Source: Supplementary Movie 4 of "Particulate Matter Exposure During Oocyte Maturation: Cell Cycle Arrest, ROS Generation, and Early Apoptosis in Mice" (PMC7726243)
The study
The authors mature germinal-vesicle-stage oocytes from CD-1 mice in vitro, with or without PM10 (airborne particles under 10 µm; the medium is filtered before use), and test what exposure does to maturation.

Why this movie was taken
It follows microtubules and chromatin in a living PM10-treated oocyte (probably 5 mg/mL; the caption is garbled), for comparison with a control in another movie. The oocyte was injected with tubulin-GFP mRNA (green, microtubules) and H2B-mCherry mRNA (red, chromatin), then held in milrinone for 3 h and washed out before imaging. Left panel: green and red fluorescence; right panel: the same merged with transmitted light (grey, DIC). Frames are 5 min apart. The printed clock gives hours after meiotic resumption, 0.0 to 8.2 h; the caption says 0–390 min, which does not match. Scale bar 20 µm. Treatment and markers are taken from the caption and file order, not from labels in the frames.

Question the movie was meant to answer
How do microtubules and chromosomes become arranged over the first hours of maturation in an oocyte exposed to PM10?

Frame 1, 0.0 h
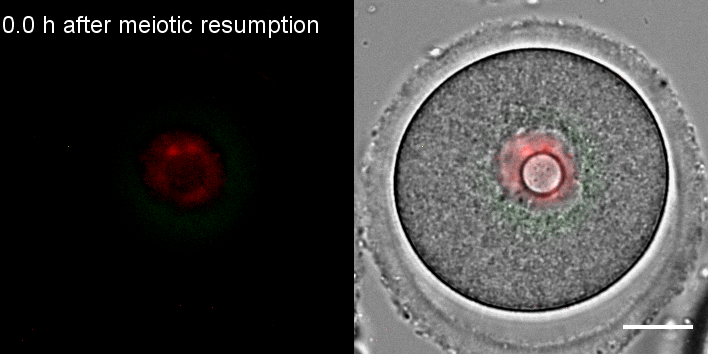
This is a fully grown mouse oocyte, stripped of its cumulus cells but still inside its zona pellucida and arrested in prophase I. In such oocytes high cAMP keeps CDK1 off. Milrinone maintains that arrest by blocking PDE3A, and washing it out lets cAMP fall and CDK1 activate, so the germinal vesicle breaks down. Mouse oocytes lack centrioles, so acentriolar MTOCs and chromatin-driven nucleation normally build a microtubule ball that becomes a bipolar spindle. Chromosomes align on it over several hours, and actin carries it to the cortex for an asymmetric division. The movie asks whether PM10 exposure disturbs this assembly and alignment, though one oocyte without its control cannot establish cause.

At clock zero the oocyte is still at the germinal vesicle stage. H2B-mCherry is confined to a nearly central nucleus about 23 µm wide, with brighter clumps around a large, intact nucleolus; individual condensed chromosomes are not yet resolved. Tubulin-GFP forms a faint perinuclear haze and is excluded from the nucleus, so the envelope is probably still a working barrier. No spindle or distinct MTOC focus is visible. The slightly uneven nuclear outline might mean breakdown is near, but one frame cannot show that.

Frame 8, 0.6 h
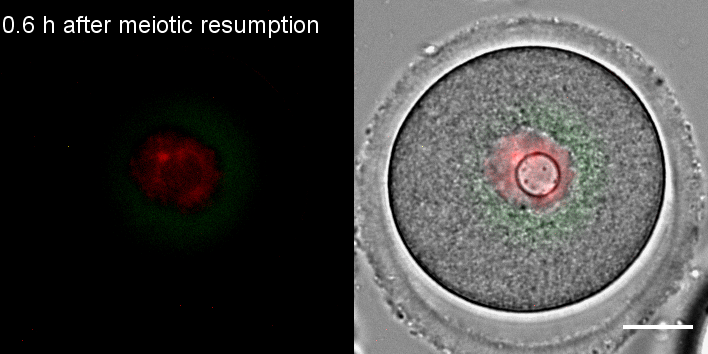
The oocyte is still in prophase I, but its nuclear surface is becoming more deformed. H2B-mCherry stays inside the nucleus and tubulin-GFP stays out, so the envelope still works as a barrier. The printed clock therefore cannot be counting from germinal vesicle breakdown; it more likely starts at milrinone washout or the start of imaging.

The nucleus has gradually gone from nearly round to lobed, bulging on the side away from the nucleolus and widening from about 23 to 26 µm. In other mouse oocytes, microtubules and dynein pull on the envelope before breakdown, while cytoplasmic actin also jostles nuclei during arrest; either could act here, and a shift in focal plane could contribute. The nucleolus remains sharply bounded and the chromatin clumped, without resolved chromosomes.

Perinuclear tubulin is modestly brighter, perhaps through local enrichment or continued translation of the injected mRNA, but no aster or spindle has formed.

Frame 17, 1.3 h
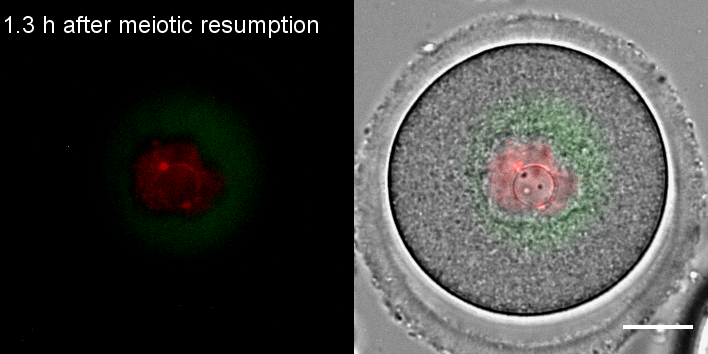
The oocyte has still not broken down its germinal vesicle, but the nucleus is probably in the final run-up to doing so. Its envelope still keeps tubulin-GFP out and the diffuse H2B-mCherry in, a pool that would disperse once the envelope ruptured. The surface stays restless: lobes come and go, and by 1.3 h a deep notch faces the tubulin-rich cytoplasm, as expected if cytoskeletal forces are pushing or pulling on a pliable envelope.

The nucleolus gives no clear sign of disassembly. Its outline is crisp at 0.8 and 1.0 h, softer between, and faint by 1.3 h, but it has faded and sharpened in the same way since the first half hour, so movement through focus is the likelier reason. Its inclusions rearrange meanwhile. The H2B rim around it, present from the first minutes, persists with bright clumps attached, the surrounded-nucleolus chromatin of fully grown oocytes (PMC11503394).

Perinuclear tubulin brightens and broadens, still without a resolved aster.

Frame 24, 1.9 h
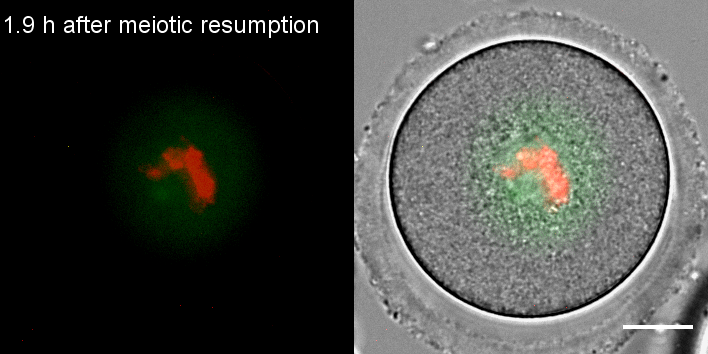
The oocyte breaks down its germinal vesicle at about 1.7 to 1.8 h, committing it to meiosis I. The nucleus first indents deeply on one side. Then, within about 10 minutes, the diffuse H2B-mCherry pool disappears and tubulin-GFP enters the former nuclear space, as expected once CDK1-driven lamina and pore disassembly opens the envelope.

The nucleolus outlasts the barrier briefly. When tubulin first leaks into the nucleoplasm it is still sharply outlined, about 12 µm across and largely tubulin-free; 5 minutes later it is gone.

Chromatin gathers on its site into a much brighter, bent mass, consistent with condensin-driven compaction and collapse around the lost nucleolus; single bivalents are not resolved. A tubulin focus, barely visible beside the indentation as the envelope opens, strengthens in the chromatin's concavity by 1.9 h. It is probably a first MTOC or microtubule aster, and may have been pressing on the envelope there. No spindle exists yet.

Breakdown within two hours of release is usual for mouse oocytes, if the clock starts at washout. The paper's control oocyte breaks down at about 1.3–1.4 h, a difference too small to interpret from one pair.

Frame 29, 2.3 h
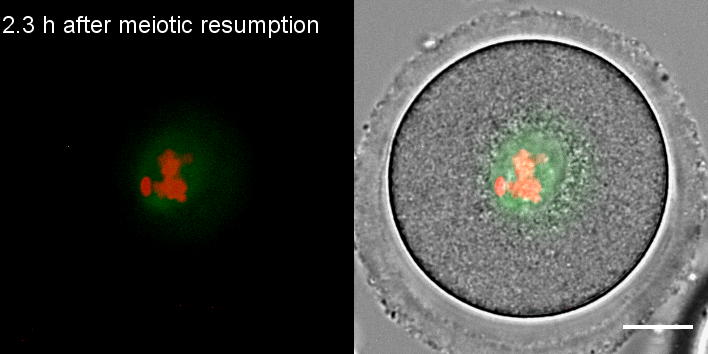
The oocyte is in early prometaphase I, about half an hour after breakdown, filling the former nuclear space with tubulin while its chromosomes draw together. At 2.0–2.1 h, besides the first focus, tubulin-GFP strengthens along the inner side of the chromatin arc. By 2.2 h it occupies an oval about 20 µm across, roughly twice as bright as the surrounding cytoplasm, with the original focus as the brightest spot on its rim. This probably combines microtubules growing around the chromatin with free tubulin entering an organelle-poor zone, since no individual fibres are resolved. The oval matches the granule-poor area around the chromosomes. No bipolar spindle is present.

The H2B-marked arc, about 21 µm long, folds into a lumpy mass roughly 13 by 15 µm, and its centre closes on the focus from about 10 to 6 µm. Continued compaction and capture by growing microtubules could both contribute. The whole recording dims abruptly at 2.3 h, so the final apparent shrinkage is partly an imaging effect.

One chromatin clump, the former tip of the arc, narrows its connection and by about 2.2 h lies apart beside the focus. It could be one or a few bivalents, possibly joined to the rest outside this plane. Separation this early is not evidence of misalignment or PM10 damage, since congression has barely begun.

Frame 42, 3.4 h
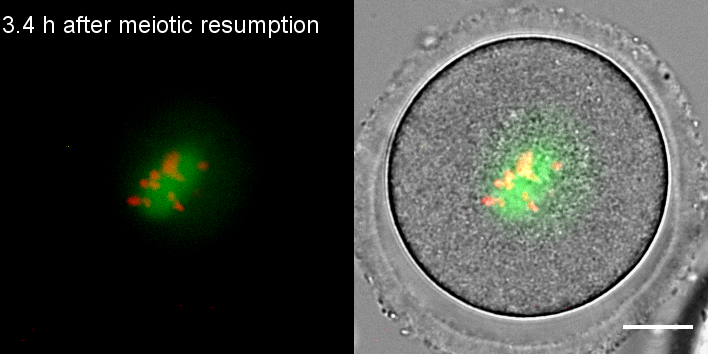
The oocyte is now building a two-ended microtubule mass and spreading its chromosomes along it, which reverses the earlier gathering. From 2.5 h a second tubulin-GFP focus brightens about 12 µm from the first, on the far side of the chromatin. The two patches strengthen, move closer and fuse by 3.2 h into a bar about 22 by 13 µm that fills the former granule-poor zone. It has two ends early, but no sharply focused poles. In other mouse oocytes, MTOCs are fragmented and sorted into two poles partly by KIF11 (PMC4501430), and microtubules first form an apolar sphere that elongates later (PMC12457643), so a bar this early is unusual.

From 2.5 to 2.8 h the H2B-marked mass opens into a branched chain, and by about 3.0 h the chain breaks into separate bodies. These number fewer than the 20 bivalents expected, and a large cluster still overlaps the bar. Growing microtubules and chromosome-arm motors probably push bivalents to its edges.

The clump that looked detached at 2.3 h is visibly joined to the rest by 2.5 h, so it was probably never separate. Scattering about 1.6 h after breakdown is normal. At the same stage, though, the paper's control oocyte has well-separated small bodies over a nearly round microtubule ball. One pair cannot tie the difference to PM10.

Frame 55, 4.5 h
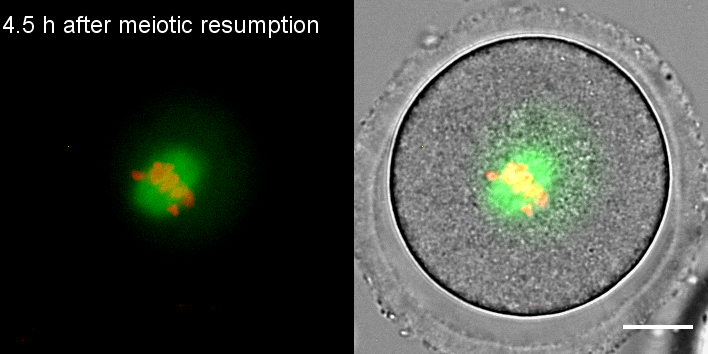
The oocyte is turning its microtubule mass into an early bipolar spindle and gathering its bivalents toward the equator, reversing the scatter seen at 3.4 h. Chromosomes stay dispersed until about 3.7 h. By 4.0 h H2B-marked bodies begin to line up across the mass's long axis, and by 4.5 h they form a lumpy oblique band with a broad tubulin-GFP lobe on either side. Neither lobe has a focused pole yet.

The outlying bivalents approach from opposite ends, moving roughly 7–10 µm along the edges rather than through the middle. In other mouse oocytes, bivalents slide over the spindle surface into a prometaphase belt, driven by chromosome-arm motors such as Kid, and stable kinetochore fibres come later. The same probably happens here.

Two or three bodies still protrude from the band, so alignment is incomplete. That is expected about 2.7 h after breakdown and is no sign of PM10 damage. The spindle has not clearly started toward the cortex.

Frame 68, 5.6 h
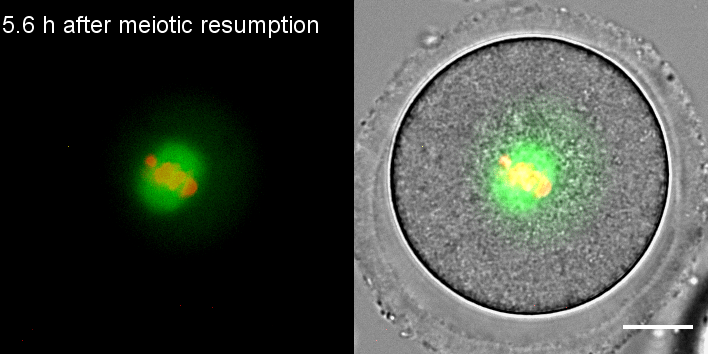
The oocyte is still in prometaphase I, refining a loose chromosome belt on a spindle that has not yet lengthened or focused its poles. The protruding body at one end joins the H2B-marked band by 4.6 h. At the other end, an outlier draws in by 4.8 h, a small body dims at the spindle edge at 5.0–5.2 h, and one still protrudes at 5.6 h. It is unclear whether these are the same bivalent, since the dimming suggests movement out of focus. In other mouse oocytes, bivalents repeatedly make and correct microtubule attachments during this stage, which could produce such a straggler.

The band tilts noticeably after 5.0 h, so the spindle is probably rotating. Its tubulin-GFP outline becomes rounder, perhaps through foreshortening rather than lost bipolarity. The spindle stays near its original place, with no clear cortical migration. About 3.8 h after breakdown, one lagging bivalent and broad poles remain within normal expectations and do not show PM10 damage.

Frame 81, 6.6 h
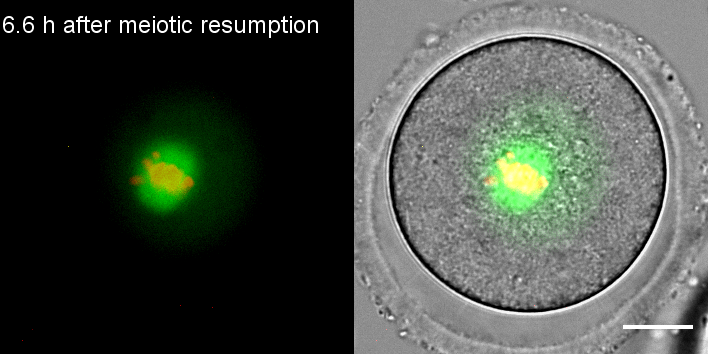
The oocyte is still in prometaphase I, holding a loose chromosome belt whose unaligned members become visible again. The straggler from 5.6 h settles against the end of the H2B-marked band by 5.9 h but remains a knob there, so the belt is nearly continuous through 6.1 h rather than tight. A haze on the same flank, already faint at 5.6 h and again near 6.1 h, brightens over about half an hour into a distinct body by 6.5 h, about 8–9 µm from the spindle centre. Another small body lifts off the band's end on the opposite side. Both remain apart at 6.6 h.

Gradual sharpening from a haze favours unaligned bivalents turning into focus, so the belt was probably never complete. Bivalents released during Aurora B/C-dependent correction of faulty attachments remain possible.

The tubulin-GFP mass is shortening rather than elongating, from about 22 by 16 µm at 4.5 h to 20 by 17 µm now, with no focused poles or migration. The paper's control oocyte, also nearly 5 h after breakdown, has a longer spindle, about 22 by 16 µm, and chromosomes confined to a narrow band. The treated oocyte therefore looks delayed beside it, though one pair cannot assign this to PM10.

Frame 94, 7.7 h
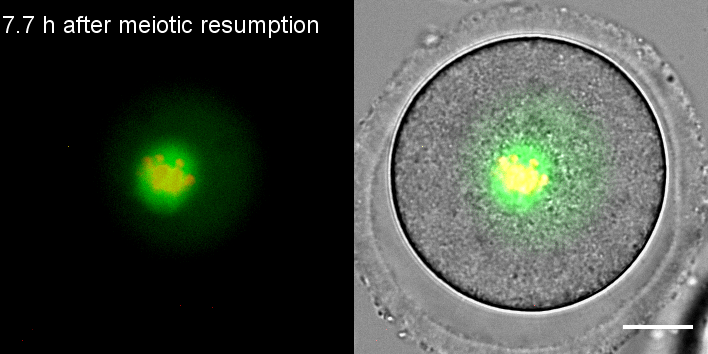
The oocyte remains in prometaphase I, and its chromosome arrangement is becoming less orderly rather than settling into a plate. The lone H2B-marked body at the spindle edge fades and sharpens repeatedly, distinct at 7.0 h and again near 7.2 and 7.5 h, and only by 7.7 h is it hard to separate from the cluster. Such flicker fits small shifts in focus more than release and recapture. Meanwhile another body bulges from the band by 6.8 h and projects clearly from 7.0 h onward. By 7.7 h, three or four knobs protrude from the same face of the cluster into one half of the spindle.

The belt has shortened from about 18 to 15 µm since 5.6 h and thickened from about 9 to 11 µm, while the tubulin-GFP mass has shrunk along its axis to about 19 µm and kept its 17 µm width. Unstable attachments could loosen the belt this way, but a spindle tilting end-on would also shorten its axis and open a ring-shaped belt to view.

The mass stays near the oocyte's centre. About 6 h after breakdown, the paper's control has a spindle of about 24 by 16 µm with its chromosomes in a compact band. Delay here is plausible, but one oocyte of each kind cannot show that PM10 is the cause.

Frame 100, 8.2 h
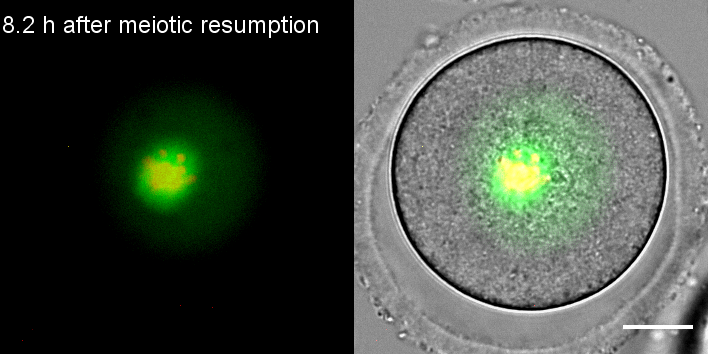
The oocyte ends the movie still in prometaphase I, with its chromosomes unaligned and its spindle still immature. Two of the H2B-marked knobs edge 1–2 µm further from the cluster into one half of the spindle; by 8.2 h one looks like a separate body and the other hangs by a thin neck. A third body on the flank of the cluster becomes smaller and fainter, perhaps tilting out of focus. Persistence over more than an hour makes brief focal flicker less likely for the two main bodies, although an obliquely viewed belt remains possible. Poorly balanced kinetochore attachments could keep bivalents off the equator.

The tubulin-GFP mass stays rounded, about 19 by 16 µm, near the oocyte's centre and without focused poles. The absence of migration, anaphase or a polar body is not by itself abnormal about 6.4 h after breakdown: the paper's control oocyte also ends undivided with a roughly central spindle. That control spindle, however, is a barrel about 24 by 15 µm with its chromosomes in a compact plate, which strengthens the case for delay. PM10, imaging stress and normal variation all remain possible causes.

The caption's 390 min may count from breakdown.

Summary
A fully grown mouse oocyte rests in prophase I until cAMP falls and CDK1 activates. The germinal vesicle then breaks down, and the oocyte builds a spindle without centrioles, from MTOCs and chromatin-driven microtubules. Here the nucleus stays intact but restless until about 1.6 h, indents, and opens at 1.7–1.8 h: the diffuse H2B-mCherry disperses, tubulin-GFP enters and the nucleolus vanishes. Condensed chromatin gathers beside a first tubulin focus while tubulin fills the former nuclear space by 2.2 h. A second focus brightens opposite the first from 2.5 h, and the two fuse into a bar about 22 by 13 µm by 3.2–3.4 h as the chromosomes scatter along it. They return to a belt by 4.5 h, with microtubules on both sides. The belt looks nearly continuous at 5.9–6.1 h, but unaligned bodies are plain from 6.3 h onward. The tubulin mass becomes rounder, about 19 by 16 µm at the end, without focused poles, migration or anaphase. The oocyte ends in prometaphase I.

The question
The movie answers the descriptive question. It shows breakdown (1.9 h), two-ended microtubule growth with scattering (3.4 h), an early belt (4.5 h), and an unsettled cluster on a rounded spindle (6.6–8.2 h). The paper's control oocyte takes another course. It breaks down at about 1.3–1.4 h, spreads small separate bodies over a nearly round ball, then elongates from about 5 h into a barrel of about 24 by 15 µm with a compact plate by 8 h. The treated oocyte's mass instead goes from elongated to round (length-to-width ratio 1.7 to 1.2, against 1.1 to 1.7 in the control). The two have similar ratios about 3.8 h after breakdown and differ clearly from about 5 h. This is consistent with impaired or delayed spindle elongation and alignment. Neither oocyte has divided or moved its spindle to the cortex by 8.2 h, so the lack of migration or anaphase is not a difference. An oblique or end-on view could exaggerate the defect, and the movie ends too early to separate delay from lasting failure. One oocyte of each kind cannot show that PM10 is responsible; that needs many oocytes.

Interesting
1. The first tubulin focus appears beside the nuclear indentation, barely visible as the envelope opens (1.75 h) and clear by 1.9 h. An MTOC or aster may have pressed on the envelope and set where the spindle began. Confidence is low to moderate, since no focus was resolved before breakdown. Imaging a pericentrin or CEP192 marker with a lamina marker, with and without nocodazole, would test it.

2. The belt seems to loosen after 6.1 h, while the spindle shortens and keeps its width. Kinetochore attachments may be released for correction, or the spindle may have turned end-on and opened a ring-shaped belt to view. A flank haze before the lone body became distinct, and its later flicker, favour turning for that body at least. Full z-stacks with kinetochore tracking, followed by cold-stable microtubule staining, would decide.

3. Microtubules grow from two separated foci into a bar before the chromosomes have fully separated, whereas the control begins with a round ball. Uneven sorting of a few large MTOCs might produce this: in other mouse oocytes, failed MTOC fragmentation disturbs spindle assembly and delays chromosome separation and congression (PMC4501430). Confidence is low, because MTOCs are not marked and there is one oocyte of each kind. Counting CEP192-marked MTOCs in many treated and control oocytes would test it.

